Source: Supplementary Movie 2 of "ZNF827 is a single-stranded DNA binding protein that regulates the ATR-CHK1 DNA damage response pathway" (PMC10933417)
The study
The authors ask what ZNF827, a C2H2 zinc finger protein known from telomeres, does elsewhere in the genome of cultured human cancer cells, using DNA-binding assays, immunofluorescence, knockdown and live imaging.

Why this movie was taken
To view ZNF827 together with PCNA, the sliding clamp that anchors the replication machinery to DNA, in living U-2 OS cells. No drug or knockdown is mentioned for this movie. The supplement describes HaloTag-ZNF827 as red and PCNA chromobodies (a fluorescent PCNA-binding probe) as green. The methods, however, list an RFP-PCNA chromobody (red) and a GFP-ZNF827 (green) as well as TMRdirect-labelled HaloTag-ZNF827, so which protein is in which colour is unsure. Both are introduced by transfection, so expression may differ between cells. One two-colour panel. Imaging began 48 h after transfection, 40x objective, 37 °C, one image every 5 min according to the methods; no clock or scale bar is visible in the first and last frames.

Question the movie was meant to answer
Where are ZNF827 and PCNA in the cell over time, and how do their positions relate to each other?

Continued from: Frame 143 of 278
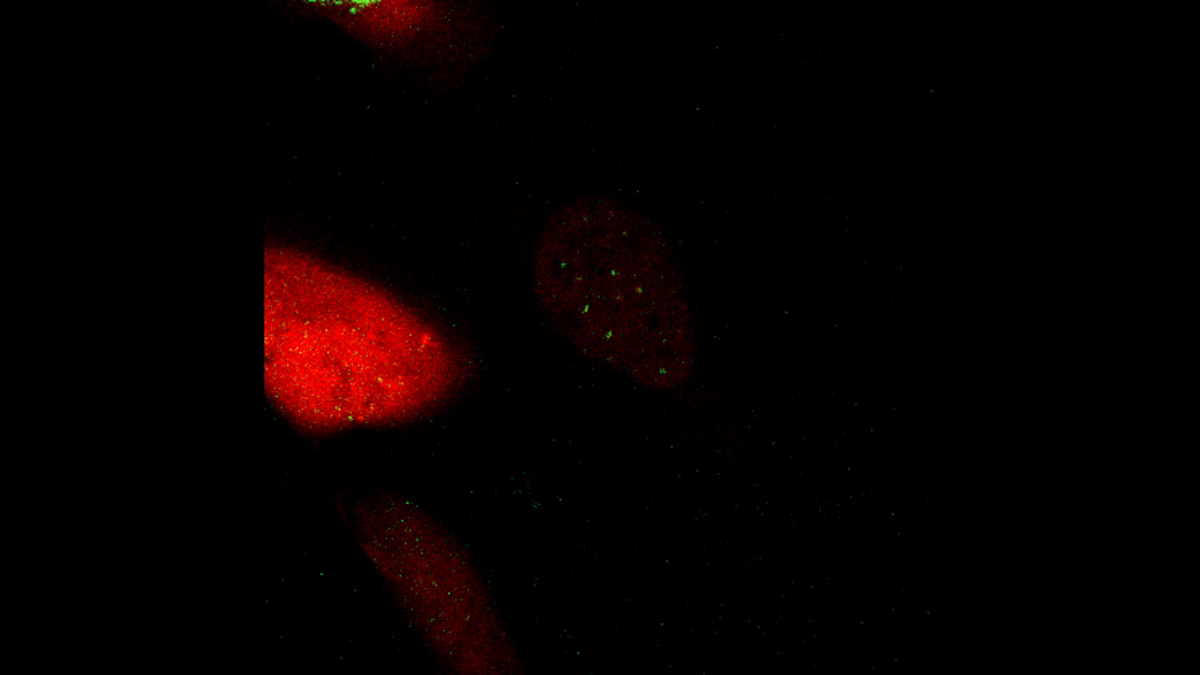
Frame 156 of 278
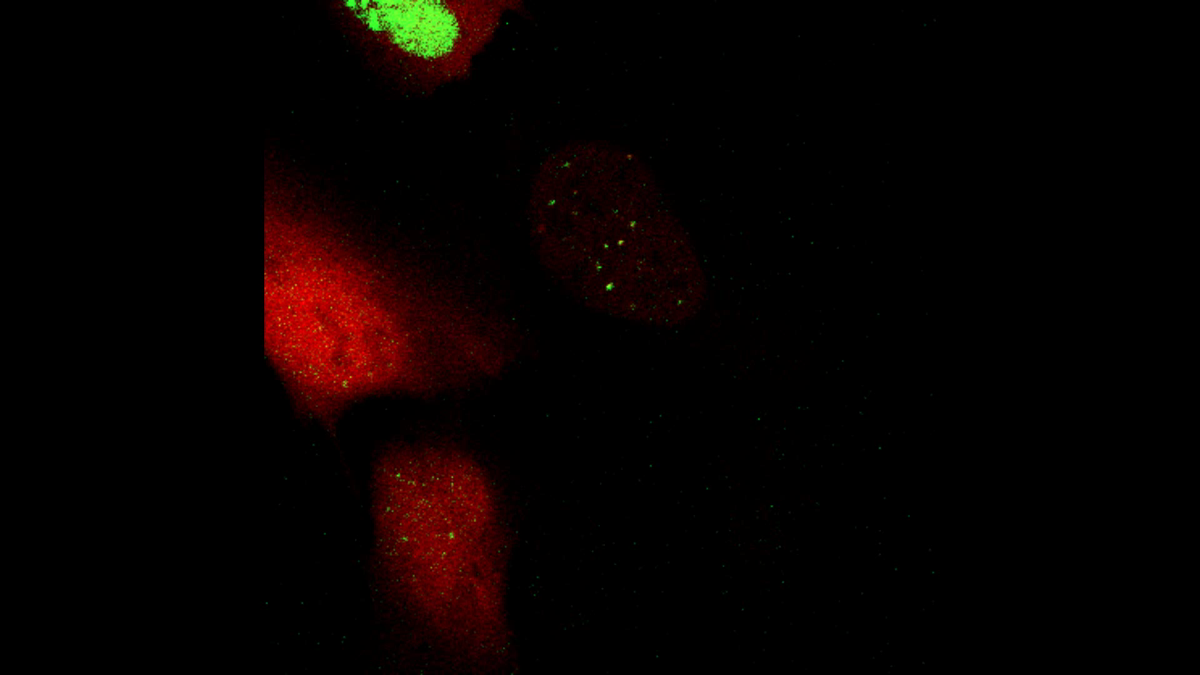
The third cell flattens rather than collapsing: over about 65 minutes its blunt tip thins into a faint sheet, probably a lamella, leaving the thicker nuclear region with nucleolus-like voids standing out. After about frame 147 it also draws out a lower corner again, so I was too quick to call that direction abandoned. By frame 152 this corner reaches the cell below, then pulls back as a smooth concave edge trailing a fine strand, probably a retraction fibre. The lower cell meanwhile broadens and brightens, showing a few second-marker puncta.

The cell at the upper margin now brings in a compact oval mass of second marker inside ruffled cytoplasm carrying the dominant marker. That restores the nuclear reading I had weakened, and probably reflects high ZNF827 expression.

The upper nucleus, shifting mainly before frame 147, still has even PCNA, consistent with G2. Its probable ZNF827 puncta persist, and some overlap weak PCNA spots. Post-replicative repair or ALT telomere synthesis is possible but unproven.

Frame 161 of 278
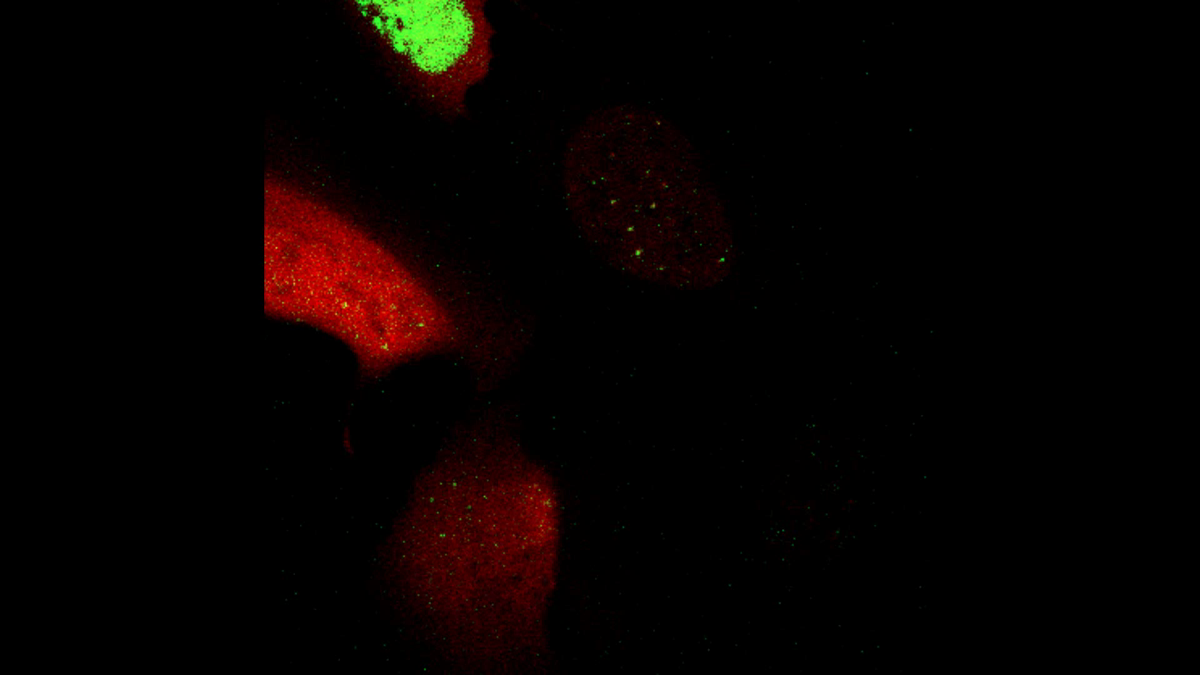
The third cell pulls its rear inward, probably by actomyosin contraction against a few remaining adhesions. Its lower margin moves toward the nucleus on both sides of a pinned corner, leaving two smooth concave arcs. From about frame 159 the distal end of its retraction fibre thickens and draws toward the cell while the connection fades, as expected if that end loses its grip and the membrane recoils. Recurrent puncta of the second marker are now clearer in its nuclear region, making noise or bleed-through a less adequate explanation there.

The lower cell spreads a thin sheet toward the third cell and dims as it widens, probably by flattening; its brighter side margin may be a thicker ruffle.

The upper nucleus migrates away from both, carrying a similar arrangement of probable ZNF827 puncta. This suggests attachment to a nuclear structure, such as chromatin. Several overlap weak PCNA spots, but no replication pattern returns, so G2 still fits.

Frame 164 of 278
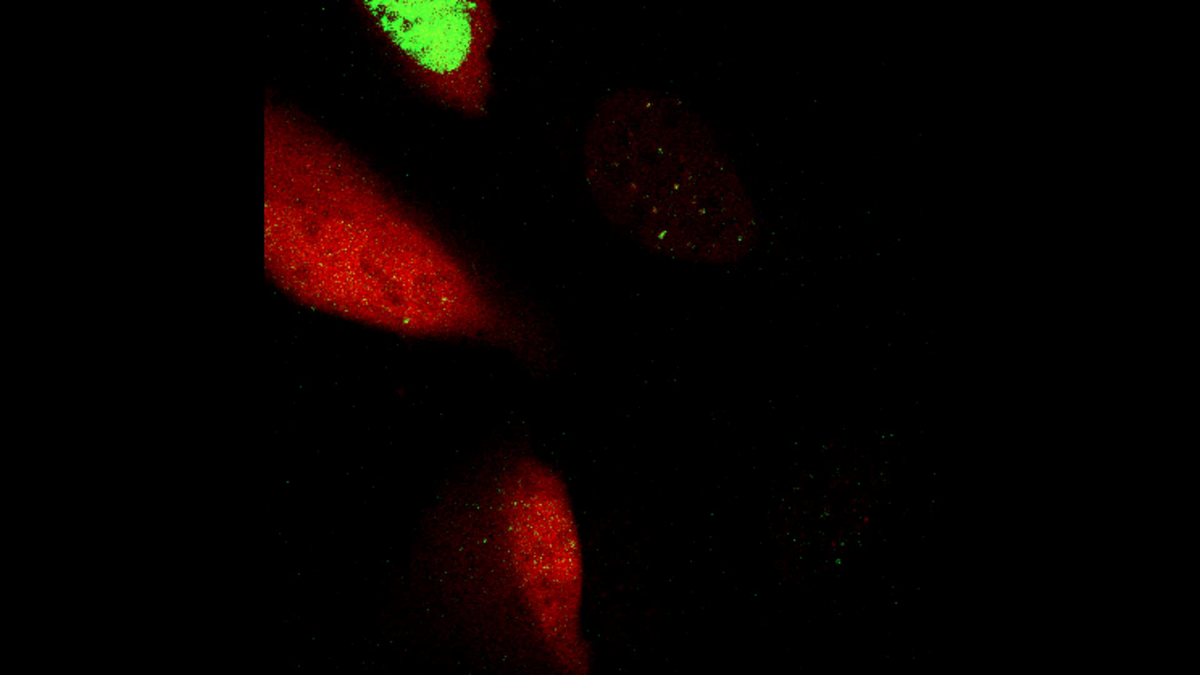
The third cell releases its last rear grip and moves its body forward. Within about 10 minutes the pinned corner blunts and its two concave arcs flatten. By 15 minutes the lower margin bows smoothly outward, as expected when cortical tension rounds a freed edge, while a thin lamella reaches farther ahead. Cytoplasm also fills in above its nucleus. One bright second-marker spot stays at the retreating margin, so it may be cytoplasmic rather than nuclear.

The lower cell gathers into a narrow, bright body along one side, leaving a dimming sheet behind. The ruffle I suggested there now looks more like thick cell body, perhaps including the nucleus, although an overlapping second cell is possible.

The upper nucleus advances again, and its main probable ZNF827 puncta shift together, keeping their spacing, which strengthens attachment to a nuclear structure. Most of these puncta now also carry a small PCNA spot, while the rest of its PCNA stays diffuse. Local clamp loading at these sites in G2 fits better than a return of replication. Elsewhere, a nucleus-sized patch of faint specks of both markers persists, perhaps a weakly expressing or out-of-focus nucleus.

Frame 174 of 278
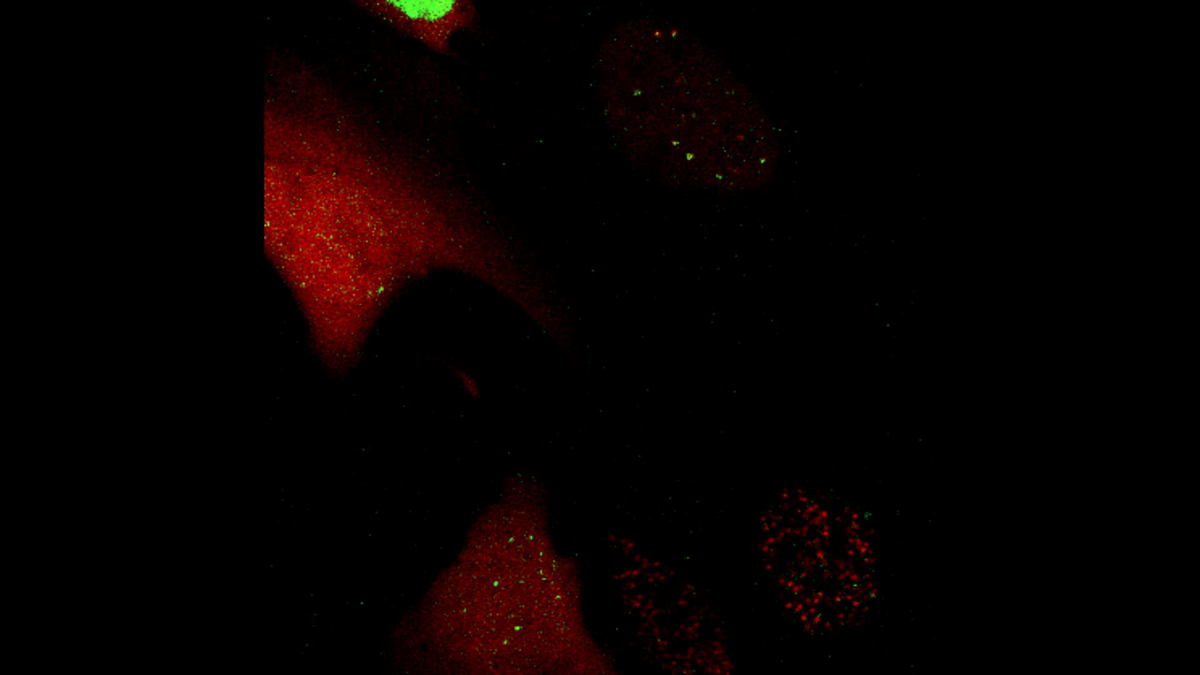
Two neighbouring nuclei on the side away from the third cell become filled with PCNA foci within about 25 to 35 minutes, probably as replication origins fire and clamps load at early S phase. One is the faint speckled patch I noted before. Numerous interior foci around nucleolus-like voids fit this stage, and little haze suggests low probe expression, so unbound PCNA would have been nearly invisible. Their near-simultaneous appearance could mean sister cells, or rising into focus together. The second marker, probably ZNF827, shows only a few specks there, without copying the replication pattern.

In the migrating upper nucleus, ZNF827-like puncta persist and most now coincide with small PCNA spots, including a pair at the nuclear edge by frame 174. Equally bright or brighter puncta in the lower cell carry almost no PCNA signal, so bleed-through cannot explain this. Such regular overlap makes local repair or ALT synthesis more plausible, still untested.

The third cell had not finished with its rear: a notch opens by frame 167 and widens, then the corner beside it extends into a point. The lower cell flattens into a broad sheet, with clearer puncta.

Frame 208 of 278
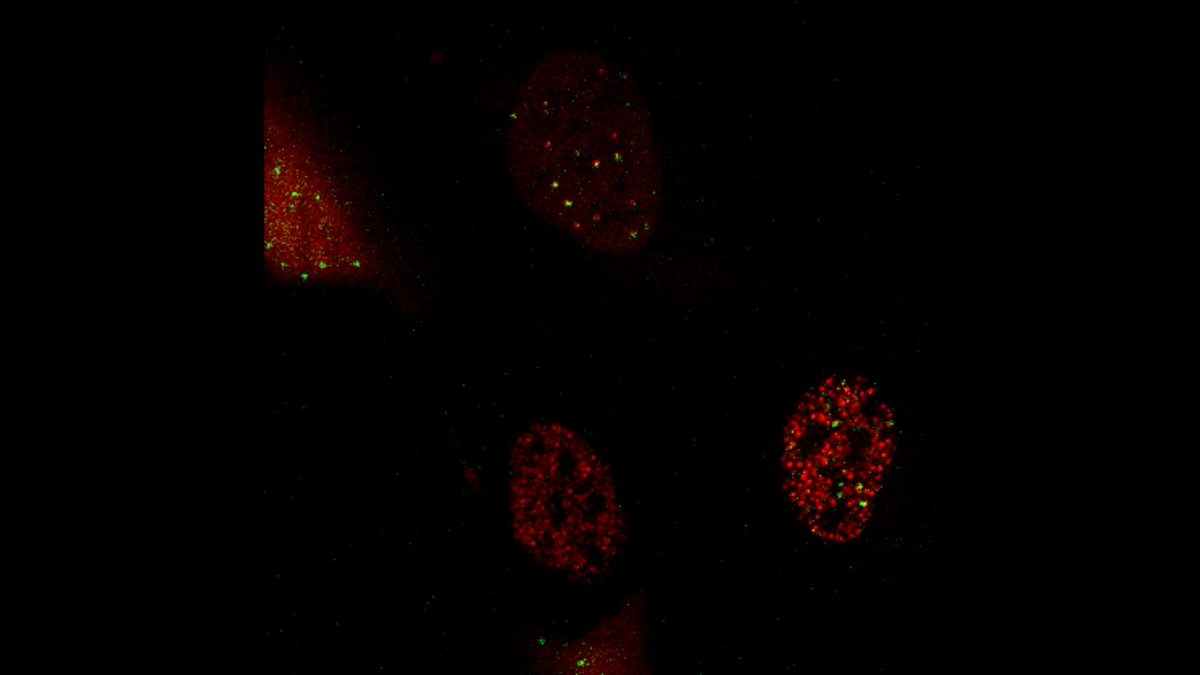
The two newly replicating nuclei stay in S phase for nearly three hours, with forks working throughout their interiors. PCNA foci become denser and brighter around dark, nucleolus-like voids without yet settling into the mid-S rim, and both nuclei are only about two-thirds the area of the older one, so early S phase still fits. Their persistence as the nuclei migrate makes a passing focus effect less likely. The nucleus farther from the third cell gains several ZNF827-like puncta, while its neighbour shows almost none, probably reflecting uneven expression. Most lie between or beside PCNA foci, and in such a crowded nucleus occasional overlap could be chance.

The older, migrating nucleus behaves differently: about a dozen small PCNA foci now stand above its haze. About 70% of them sit on ZNF827-like puncta, and most of the puncta carry PCNA. The PCNA at these puncta has grown about threefold since frames 141-150, while the puncta themselves are hardly brighter, as if PCNA gathers where ZNF827 already sits. Local repair or ALT synthesis would fit. It has gone nearly nine hours since its last obvious forks without mitosis, so my G2 reading may need to include G2 delay.

The third cell retracts its pointed corner and moves largely out of view, with more bright puncta of uncertain compartment.

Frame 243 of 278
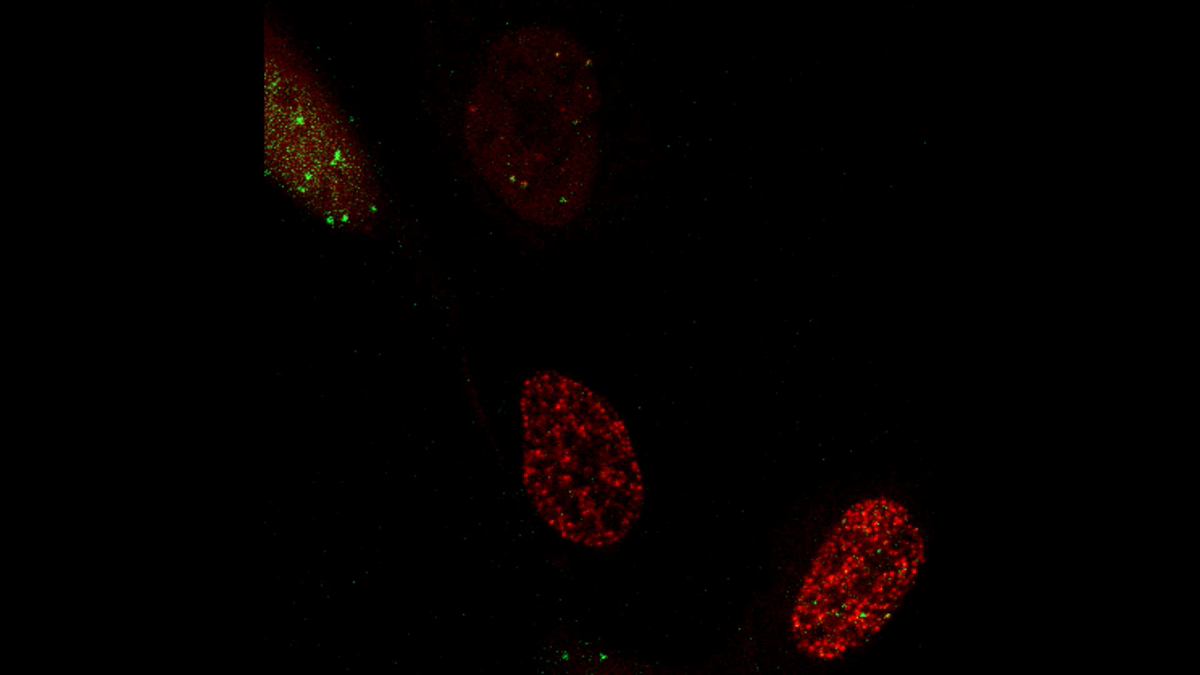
The nucleus nearer the third cell is now probably passing from early into mid S phase, about six hours after its foci appeared. Through frame 237 fine PCNA foci fill its interior; by frame 243 they gather into a beaded rim and coarser clusters with gaps between, as when replication shifts to peripheral and perinucleolar chromatin. Its neighbour briefly moves partly out of view, then returns elongated and still densely filled with forks. Its ZNF827-like puncta stay few and mostly beside PCNA foci, so they do not follow the replication programme.

In the older nucleus, the small PCNA foci and ZNF827-like puncta both thin out after about frame 231, though most of the remaining puncta still carry PCNA. Completion of local repair or ALT synthesis would fit, but loss of both could also mean a focal shift. It still has not divided, which strengthens the case for G2 delay.

The third cell narrows as the second marker becomes denser within it, filling a finely speckled, perhaps nuclear domain. Some larger clumps lie along the edge of this domain, close to the cell margin, so it is not certain that all are chromatin-bound.

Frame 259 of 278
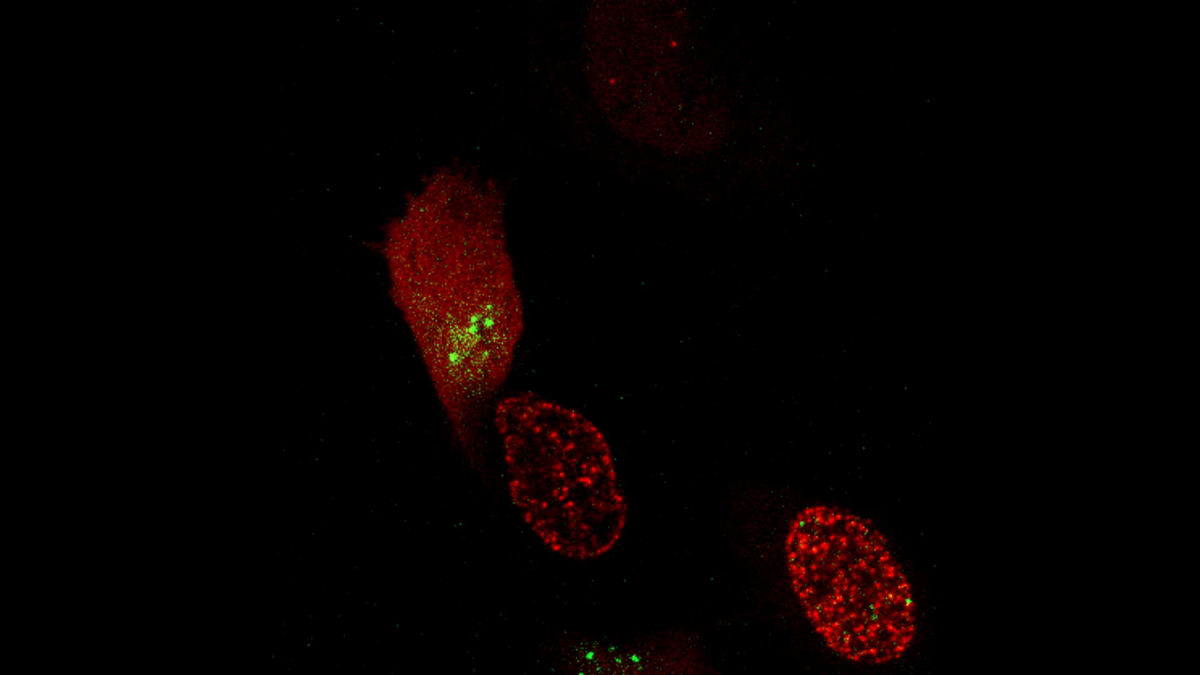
The third cell frees its rear and recoils toward its front. For about 70 minutes it creeps along behind a thin leading process. Then, within about 10 minutes (frames 257 to 259), its body snaps forward and becomes short and brighter, with a spiky trailing edge, probably retraction fibres left by lost adhesions. The second marker moves with it as one compact, oval, clumpy domain, leaving the rest of the cell nearly empty at frame 258. That looks like a whole nucleus carried forward, so the nuclear reading of this signal is stronger. The domain then shrinks by about a third and loses roughly half its signal by frame 259, as if the nucleus were condensing, although thickening could also shift the optical section.

The S-phase nucleus beside it firmly shows the mid-S pattern, its beaded PCNA rim persisting as interior foci grow sparser. Its neighbour turns and remains dense with forks, but coarser foci and an emerging rim suggest it follows later. ZNF827-like puncta mirror neither change.

In the older nucleus, paired spots last through frame 246; then PCNA foci persist mostly without a ZNF827-like partner. Their association is therefore not obligatory.

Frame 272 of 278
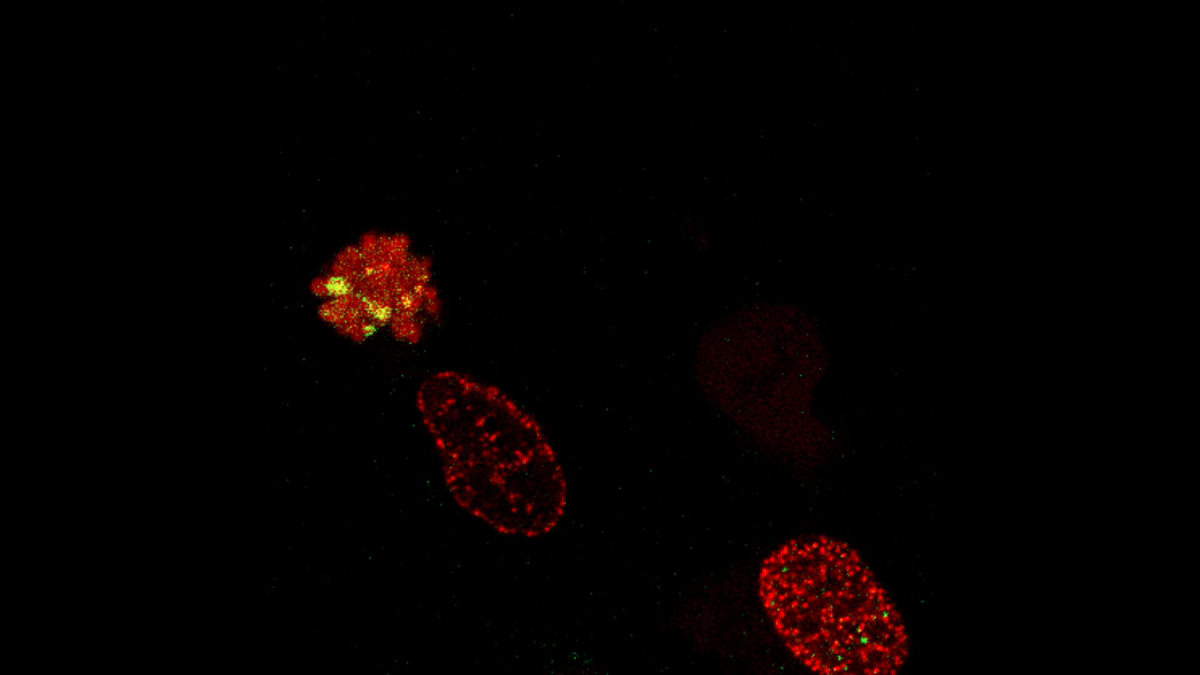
The third cell is probably dying by apoptosis, so its recoil at frame 259, which I read as rear release during migration, was more likely the start of collapse. Within 10 minutes it rounds and blebs over its whole surface, and it keeps blebbing, compact and undivided, for about an hour. In other apoptotic cells, caspase-cleaved ROCK1 drives the forceful contraction and blebbing [PMC8087448]. The second marker condenses into a few dense bodies, some inside blebs; if this is chromatin-bound ZNF827, nuclear fragmentation would fit, though displaced aggregates remain possible. Transfection stress is one conceivable cause.

The older nucleus clears its last PCNA foci by about frame 263 and then very probably enters mitosis. At frame 266 its cell body pulls in, the nucleus shrinks and PCNA probe begins to fill the cytoplasm. Five minutes later no nuclear boundary is left, and the cell is one even, round body tethered to its old place by a membrane strand, soon only about 40% of its former area. In other cells with PCNA chromobodies, this rapid spread and rounding marks nuclear envelope breakdown [PMC3447815]. A bulge at frame 272 may begin cleavage; chromosomes are unlabelled. This ends roughly 13 hours without obvious forks, supporting a delayed G2.

The mid-S nucleus keeps its beaded rim, while its neighbour remains denser but increasingly rimmed. The latter's few ZNF827-like puncta still ignore this progression.

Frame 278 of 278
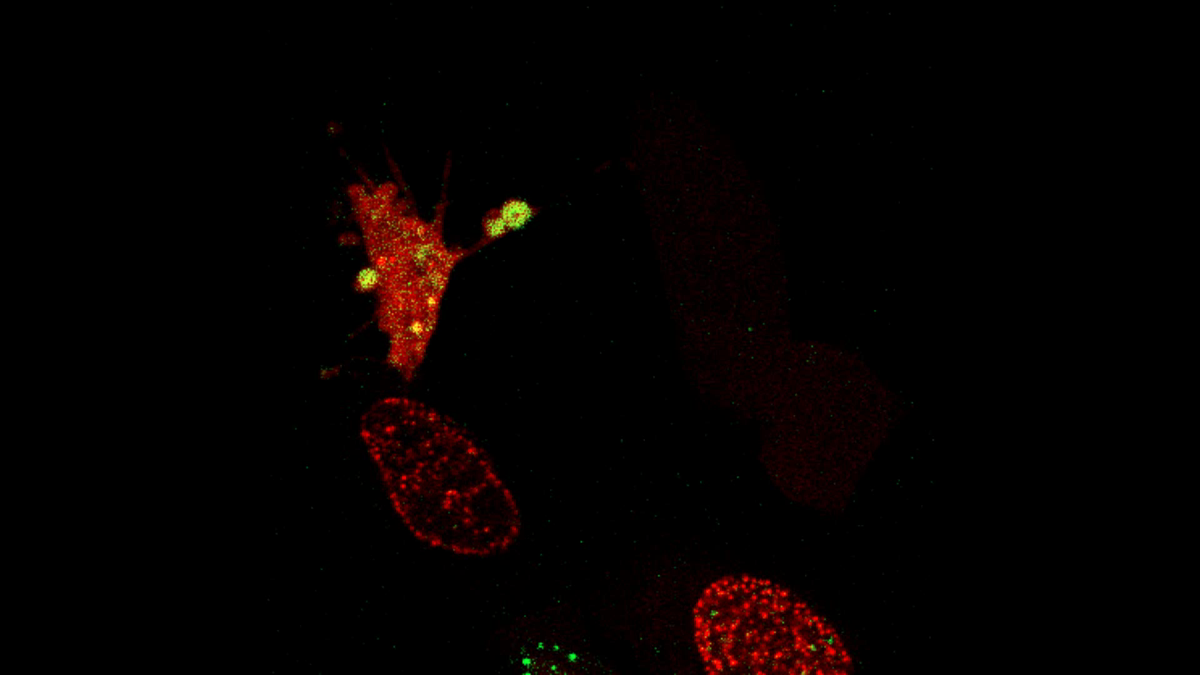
The dying cell goes from blebbing to breaking up into apoptotic bodies. Over 30 minutes it stretches into a tapered body and sends out thin processes. Two dense bodies of the second marker bud from one side, then move away on a membrane thread, and a third stays at the opposite edge. In other apoptotic cells, thin apoptopodia separate membrane-bound fragments this way. The cargo may be fragmented chromatin carrying ZNF827, but in monocytes such beaded threads exclude nuclear DNA [PMC4490561], so aggregates remain possible without a DNA stain.

The rounded older cell very probably divides. Its bulge becomes a second lobe, and a cleft separates two parts by frame 274, about 35 to 40 minutes after the nuclear boundary was lost. The two then flatten and spread side by side, as daughters do after cytokinesis. They look unequal, perhaps because the division was tilted through the optical section. PCNA is still even throughout both, with no new nuclei visible yet, so nuclear re-import has not been seen.

The mid-S nucleus keeps its PCNA rim, and its neighbour stays dense with forks around sparse ZNF827-like puncta. A cell at the lower margin, probably the lower cell returning, shows bright puncta without PCNA foci. Overall, these puncta do not follow the replication programme, although in the older nucleus most of them gathered PCNA in the hours before it divided.

